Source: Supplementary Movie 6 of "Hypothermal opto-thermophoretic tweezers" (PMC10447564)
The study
The authors shine a low-power laser on a thin gold film under a liquid sample, which makes a local temperature gradient that can push or pull small objects. A Peltier device sets the temperature of the whole sample. They test how beads, human red blood cells (erythrocytes) and gold-coated vesicles respond to the laser at different sample temperatures.

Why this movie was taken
It is one of the tests of erythrocytes in fluids of different salt strength. Here human erythrocytes are in a hypotonic (low-salt) solution, 0.3X PBS, filmed at ambient temperature and at about 4 °C. The laser is 532 nm, 0.44 mW. The images are transmitted white-light microscopy; no fluorescent marker is described, so the colours do not report a molecule. In the paper's figures a green crosshair marks the laser beam centre; the bright yellow spot at the crosshair is probably the laser, but this is not stated. One panel. Scale bar 5 µm. The frame interval and the times when conditions change are not given.

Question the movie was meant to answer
How do erythrocytes in low-salt solution behave near the laser spot, and does this depend on the sample temperature?

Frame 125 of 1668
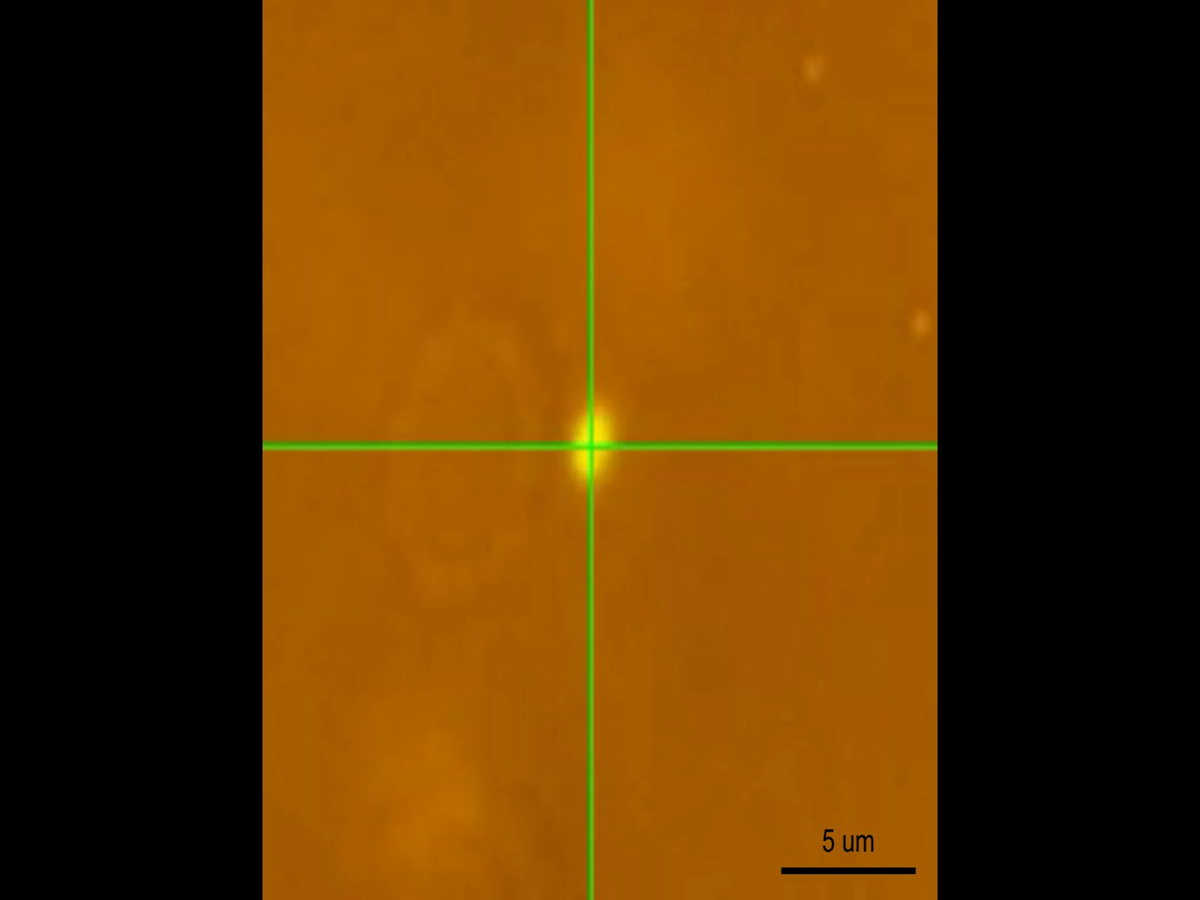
Human erythrocytes have no nucleus: each is a flexible membrane, braced by a spectrin-actin skeleton, around a concentrated haemoglobin solution. In hypotonic fluid water enters through aquaporins faster than ions can leave, so the cell swells toward a sphere. Whether it also bursts here is uncertain. Half of normal cells lyse at about 0.41% NaCl, just under half of isotonic strength (PMC12920795), and 0.3X of a standard PBS is below that; but the same study labels 0.5X as isotonic and its 0.7X cells are crenated, which would make 0.3X a milder stress that most cells should survive. The experiment asks how such cells move when laser-heated gold makes the fluid warmer on one side: water and ions at the charged membrane can then drive thermo-osmotic flow and thermophoresis, toward heat or away from it.

The opening card sets this section at 27 °C and announces repulsion. One erythrocyte lies beside the beam, its centre about 5 µm and its nearer edge about 2 µm away, and it is not trapped there. Its rim is barely visible and its interior nearly matches the fluid, which suggests a haemoglobin-poor ghost, although poor focus could also fade it. Its tall outline says little about shape: in the same study's bead movie, spherical beads appear about a third too tall, so the display is probably squeezed sideways. A blurred body farther away may be another cell out of focus. One frame cannot yet show attraction or repulsion.

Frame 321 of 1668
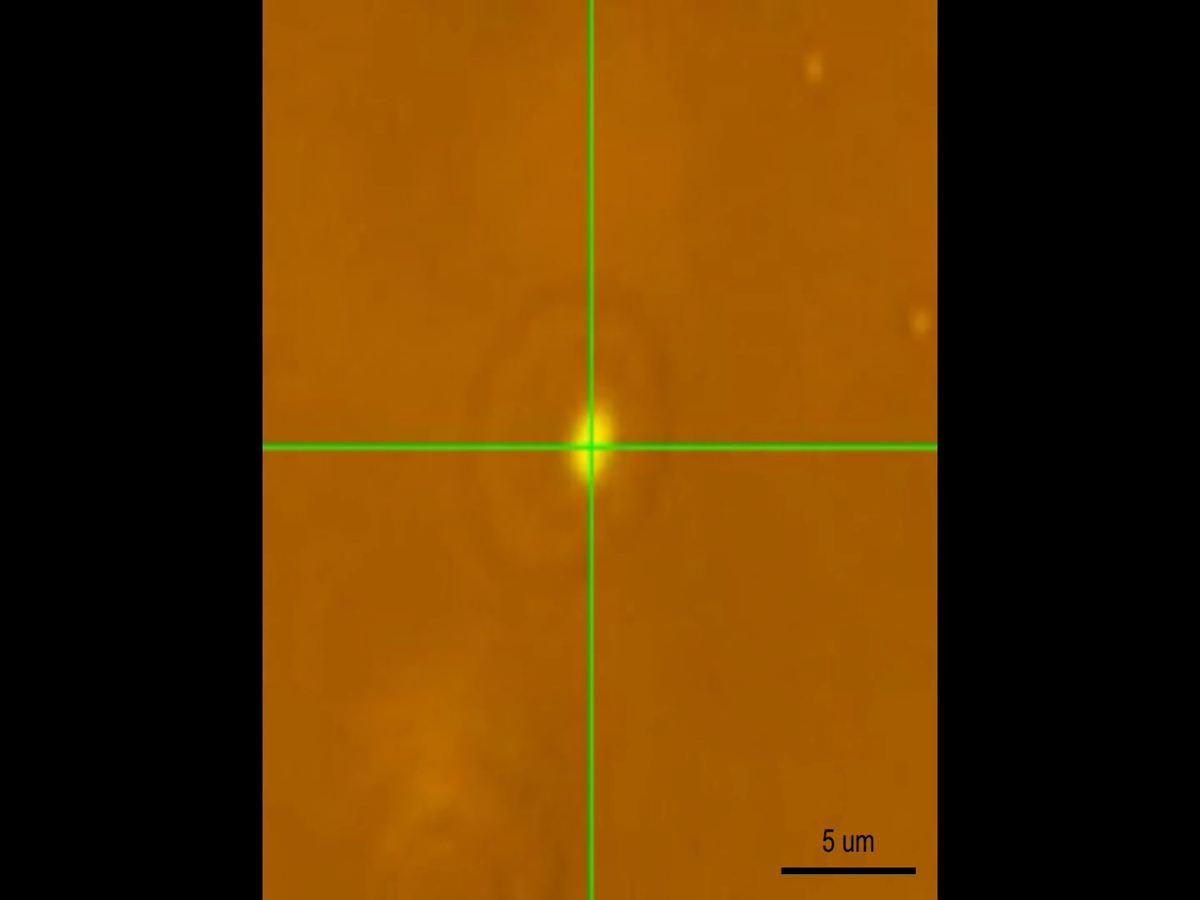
The erythrocyte slides inward to the heated spot at 27 °C and stops over it. It travels 4–5 µm sideways, is over the beam by about frame 220, then stays within about 1 µm of it through frame 321. Two small specks nearby do not move, which rules out stage drift, so the membrane moves as one body. The stop at the beam argues against a steady current sweeping the cell past.

This sideways approach need not mean that the membrane is attracted to heat. Near heated gold, fluid flow can push particles toward the hot spot while thermophoresis pushes them away close to it (PMC7615027). In the same study's bead movie at 27 °C, labelled repulsion, the bead also slips toward the beam first and then goes out of focus while staying near the beam axis. Inflow along the substrate, perhaps with thermo-osmotic slip on the membrane, is therefore at least as likely as true attraction. Direct optical pull is less likely at 0.44 mW on such a pale cell. The rim now shows an extra ring, as if the cell sits at a different height, and its interior still nearly matches the fluid, so the ghost interpretation stands unchanged.

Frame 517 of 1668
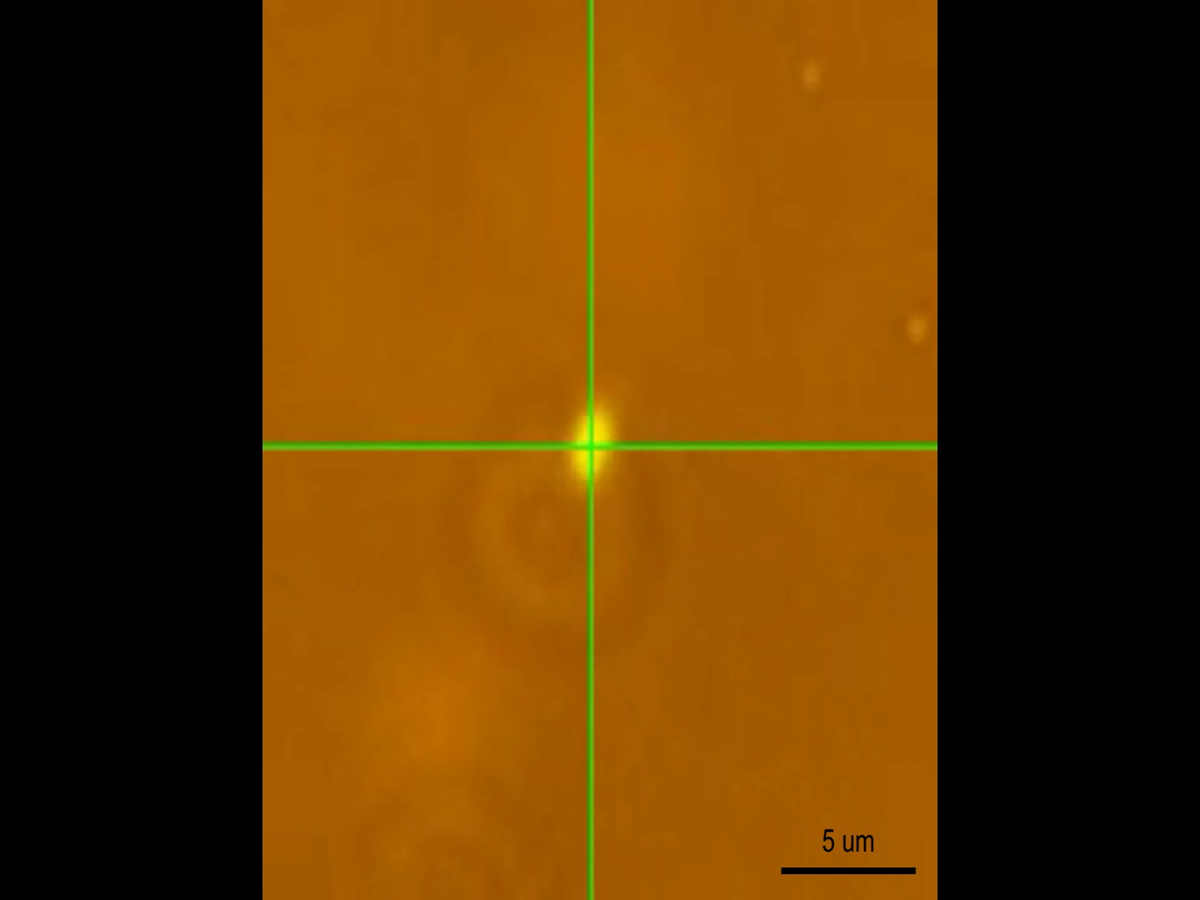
The erythrocyte leaves the heated spot, probably upward off the gold as well as sideways. Its centre stays within about 1 µm of the beam to frame 391, slips to roughly 2 µm by about frame 440–466 and ends about 2.5 µm off. From about frame 436 its thin rim turns into broad concentric rings with a bright then dark-centred middle, while the specks stay as sharp as before and shift only about 0.2 µm. So the cell, not the focus knob, has changed height; if the specks mark the gold, it can only have risen. The same study's bead at 27 °C develops growing rings in the same way under the label repulsion.

This fits a push away from the hot surface, probably by thermophoresis or thermo-osmotic slip, perhaps helped by warm fluid rising from the spot. Escape from a weak hold by Brownian motion could add the sideways slip. A blurred body farther out moves about 2 µm toward the beam over the same frames, opposite to the cell, so one uniform current does not explain both, though return flow at another height could.

Allowing for the squeezed display the cell is close to round, so its change of appearance is mainly a change of height, not of shape. A round outline is what a swollen cell or ghost should have.

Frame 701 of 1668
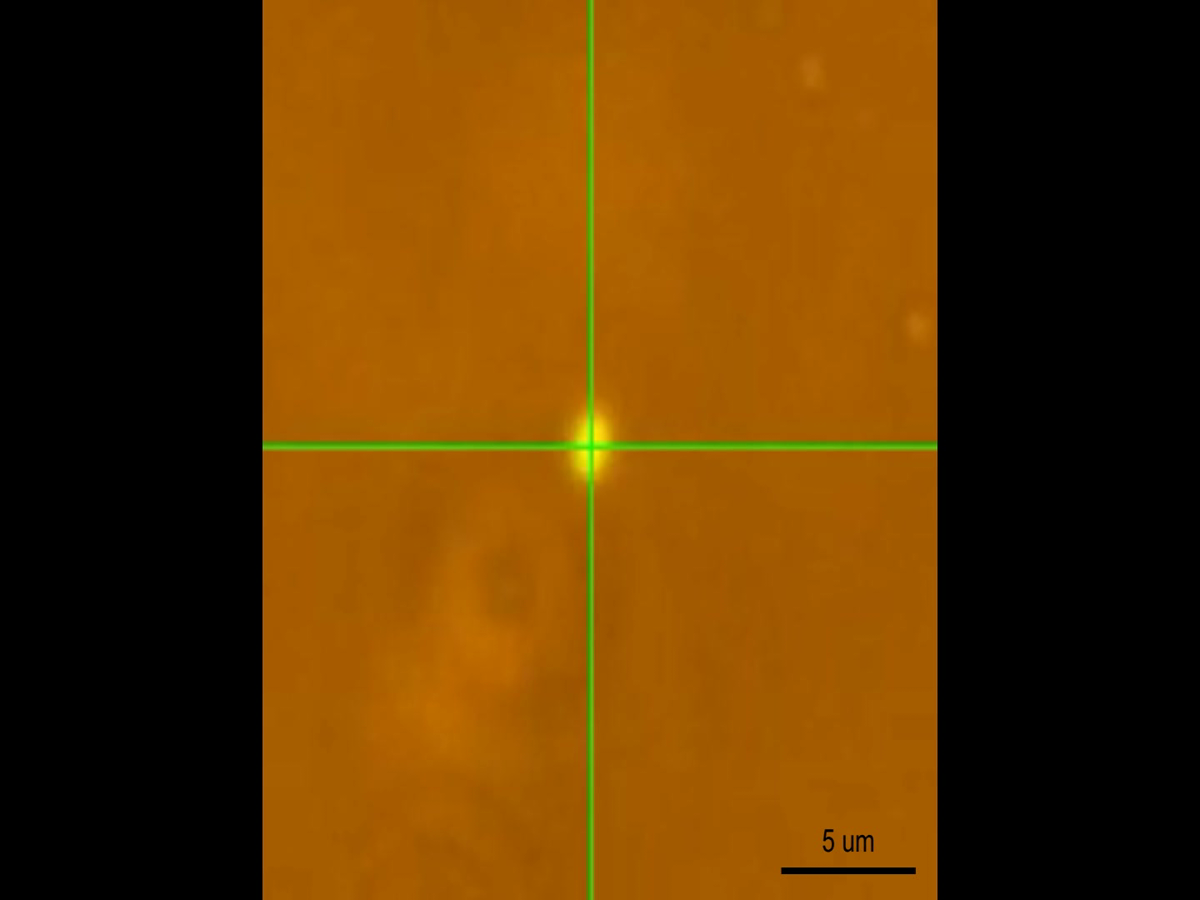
The erythrocyte is no longer held and works its way away from the heated spot. Its centre lies about 2.7 µm from the beam at frame 517, reaches about 3.5 µm by frame 550, hovers there through frame 609 while shifting sideways, and then retreats to almost 5 µm. The specks move only about 0.1 µm up to frame 609, so the cell itself is moving. Its strong dark-centred rings persist while the specks are still sharp, so it stays well off the plane in which it arrived, probably above the gold.

Continued net retreat at a different height fits repulsion from the warm surface at 27 °C better than a brief slip within a trap. The halting, curved path also suits Brownian motion or local flow, and without the frame interval these cannot be separated. The blurred body moves about 1 µm closer to the beam by frame 604 while the cell moves out, so they are not carried by one shared current.

The rings stay close to round once the squeezed display is allowed for, so they give no good evidence of flexing. After frame 609 the specks blur too, so later changes in the rings partly reflect a focus change, not further haemoglobin loss. The cell's overlap with the blurred body does not establish contact.

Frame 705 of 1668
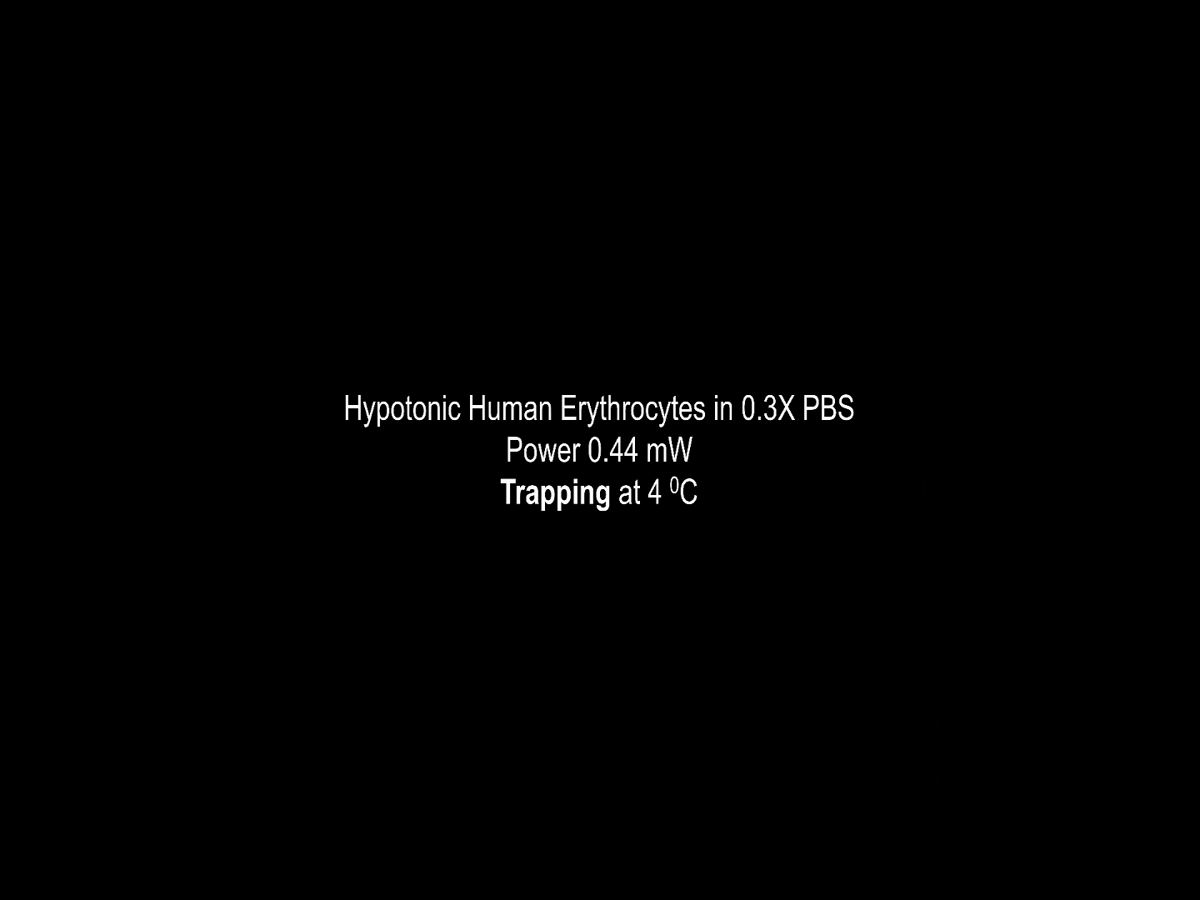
No cell is visible in this interval: the recording cuts to a title card announcing "Trapping at 4 °C" at the same 0.3X PBS and 0.44 mW, so the erythrocyte's retreat cannot be followed further. The next section may show a different cell, after an unknown gap.

The section that has just ended was labelled repulsion at 27 °C. There the ghost-like cell slid to the heated spot, stayed over it for a time, then lost its original focal plane and moved off. The inward slide may have been flow along the substrate, and the later change of height and retreat are the part that fits repulsion.

"Trapping" is the authors' description, not yet an observed result. For many dilute solutes in water the Soret coefficient rises with temperature and is often negative, meaning motion toward heat, in the cold; this is usually linked to hydration (PMC7077373). If that holds for this membrane, a cooled cell should not only come in sideways but also stay over the spot at a steady height.

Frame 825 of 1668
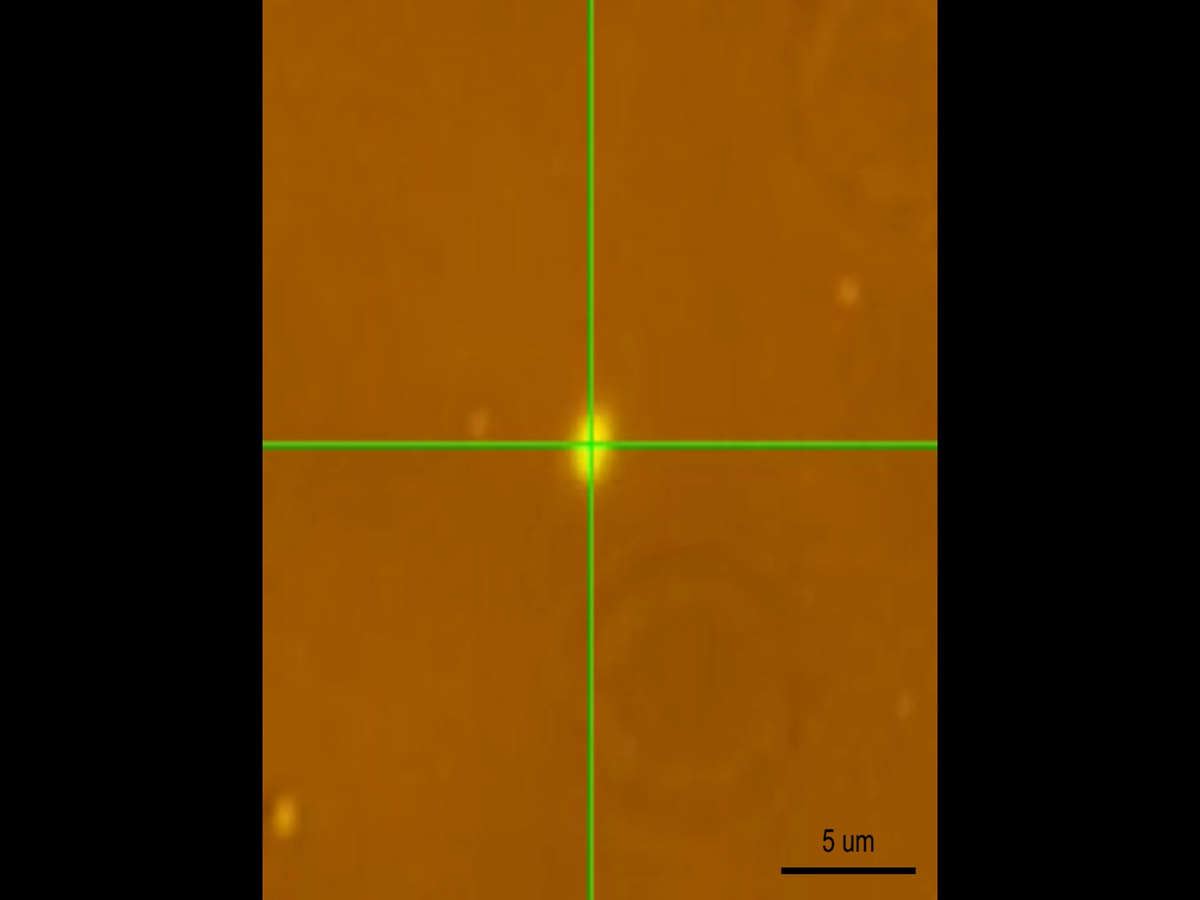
In the section titled 4 °C, the erythrocyte starts outside the heated spot and is not yet trapped. Its centre lies about 7.5 µm from the beam and its nearer rim about 3–3.5 µm, so the gradient across it should be weaker than at the beam. This gives a fairer test of inward movement than the 27 °C section, where the cell began closer to the spot. A second faint, ring-like body about 15 µm away is probably another cell.

The cell's rings enclose an interior only about 3% darker than the fluid. In the same study's 0.5X movie, erythrocytes that have not ruptured are about 5–7% darker inside, so this cell may be haemoglobin-poor, though differences in focus and lighting weaken the comparison. In other work, ghosts lysed in the cold reseal slowly, so this membrane may still be leaky; its history is unknown. Thermo-osmosis needs only its charged surface, not active ion pumps.

Once the squeezed display is allowed for, the bright rim is nearly round and roughly 6.5–7 µm across, as a swollen cell or ghost should be. No movement can be judged yet.

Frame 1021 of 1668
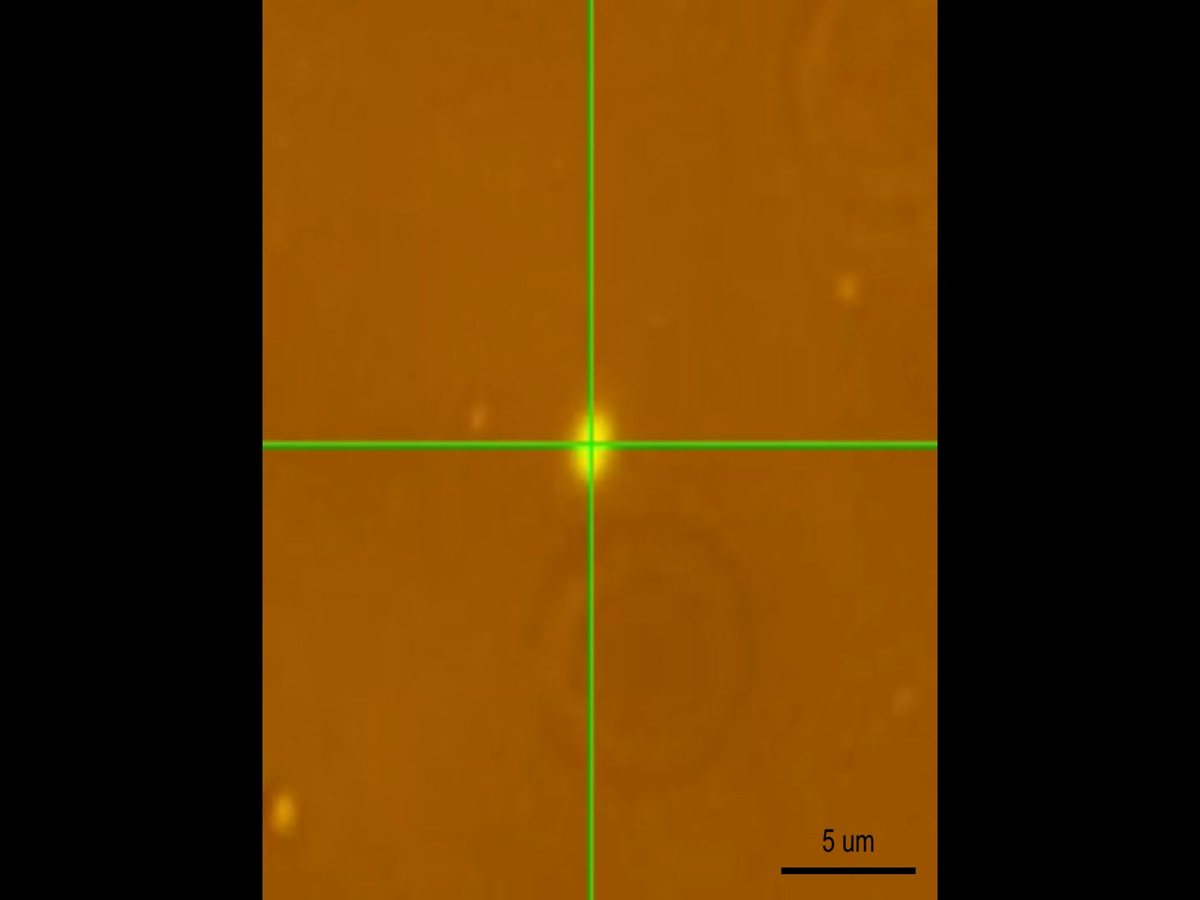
At nominal 4 °C, the erythrocyte creeps up the temperature gradient but is not yet trapped. Its centre closes from about 7.5 to 6 µm from the beam, and its nearer rim comes to about 2 µm. The approach is gradual and oblique, roughly 2 µm sideways and 1 µm in the other direction. The specks shift only about 0.2 µm, so stage drift explains little of this, and the neighbouring faint cell hardly changes position, which weakly argues against a sweeping current.

This fits weak attraction, probably from thermo-osmotic slip of water and ions along the charged membrane, perhaps with flow along the substrate. The oblique path also allows diffusion or local flow. If attraction is responsible, the cell should turn more directly inward and speed up as the gradient steepens near the spot.

The faint rings keep a similar size and outline, so there is no sign of further swelling or rupture, and the ghost interpretation is unchanged.

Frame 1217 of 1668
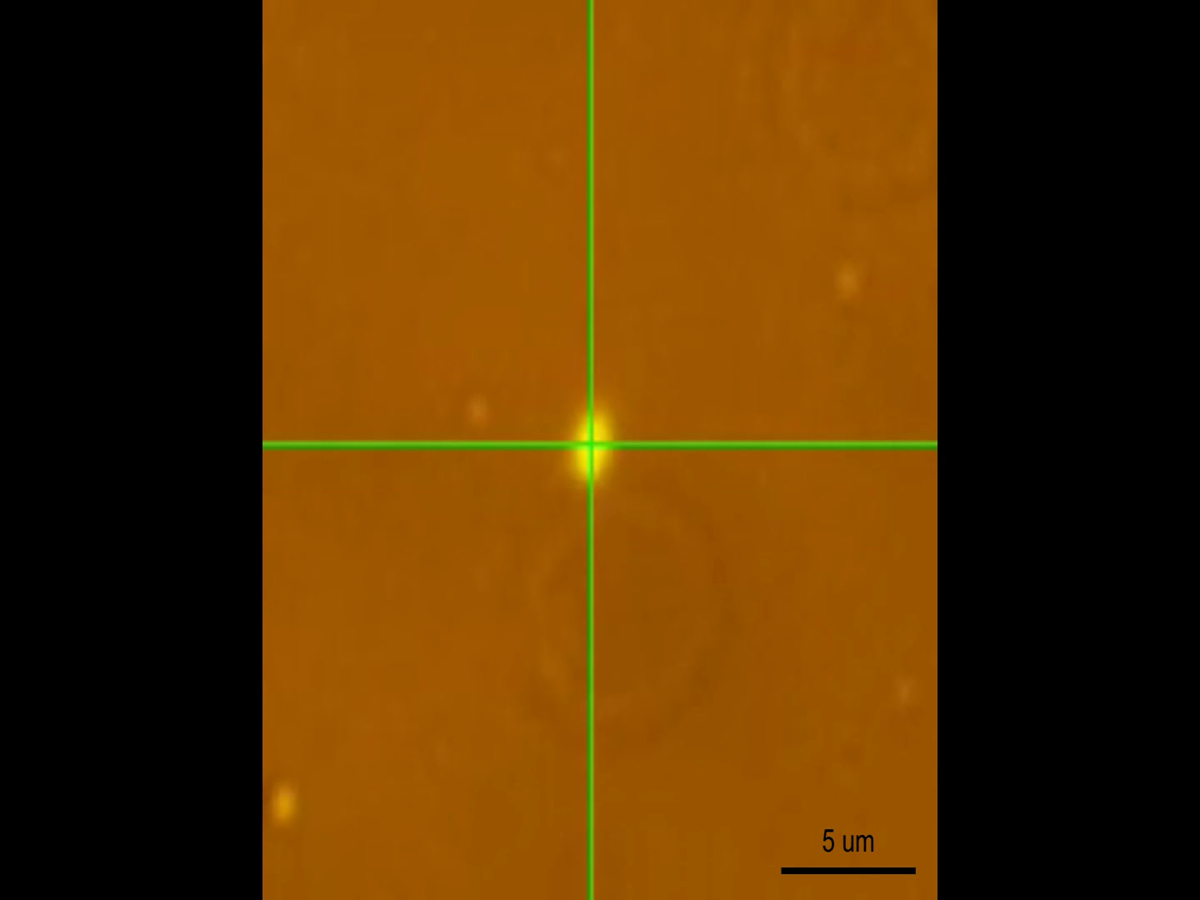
At nominal 4 °C, the erythrocyte continues up the temperature gradient but is still not trapped. It moves little through frame 1119, then more directly inward. Its centre closes from about 6 to 4.6 µm from the beam, and its nearer rim from about 2 µm to within about 0.5 µm of it. The specks shift only about 0.25 µm the same way, so most of the approach, roughly 1 µm, belongs to the cell. The late, straighter advance partly meets the earlier prediction for attraction, though one step is also within reach of diffusion.

Buoyant convection is an unlikely driver, because water near 4 °C barely expands on warming. Thermo-osmotic slip remains the better guess: low salt thickens the ion layer at the charged membrane, giving the gradient more interfacial fluid to act on. The more distant cell, about 15 µm away, shows no clear approach, perhaps because the gradient there is too weak.

The rim fades slightly, which could be a small change in focus or height and is no evidence of new haemoglobin loss.

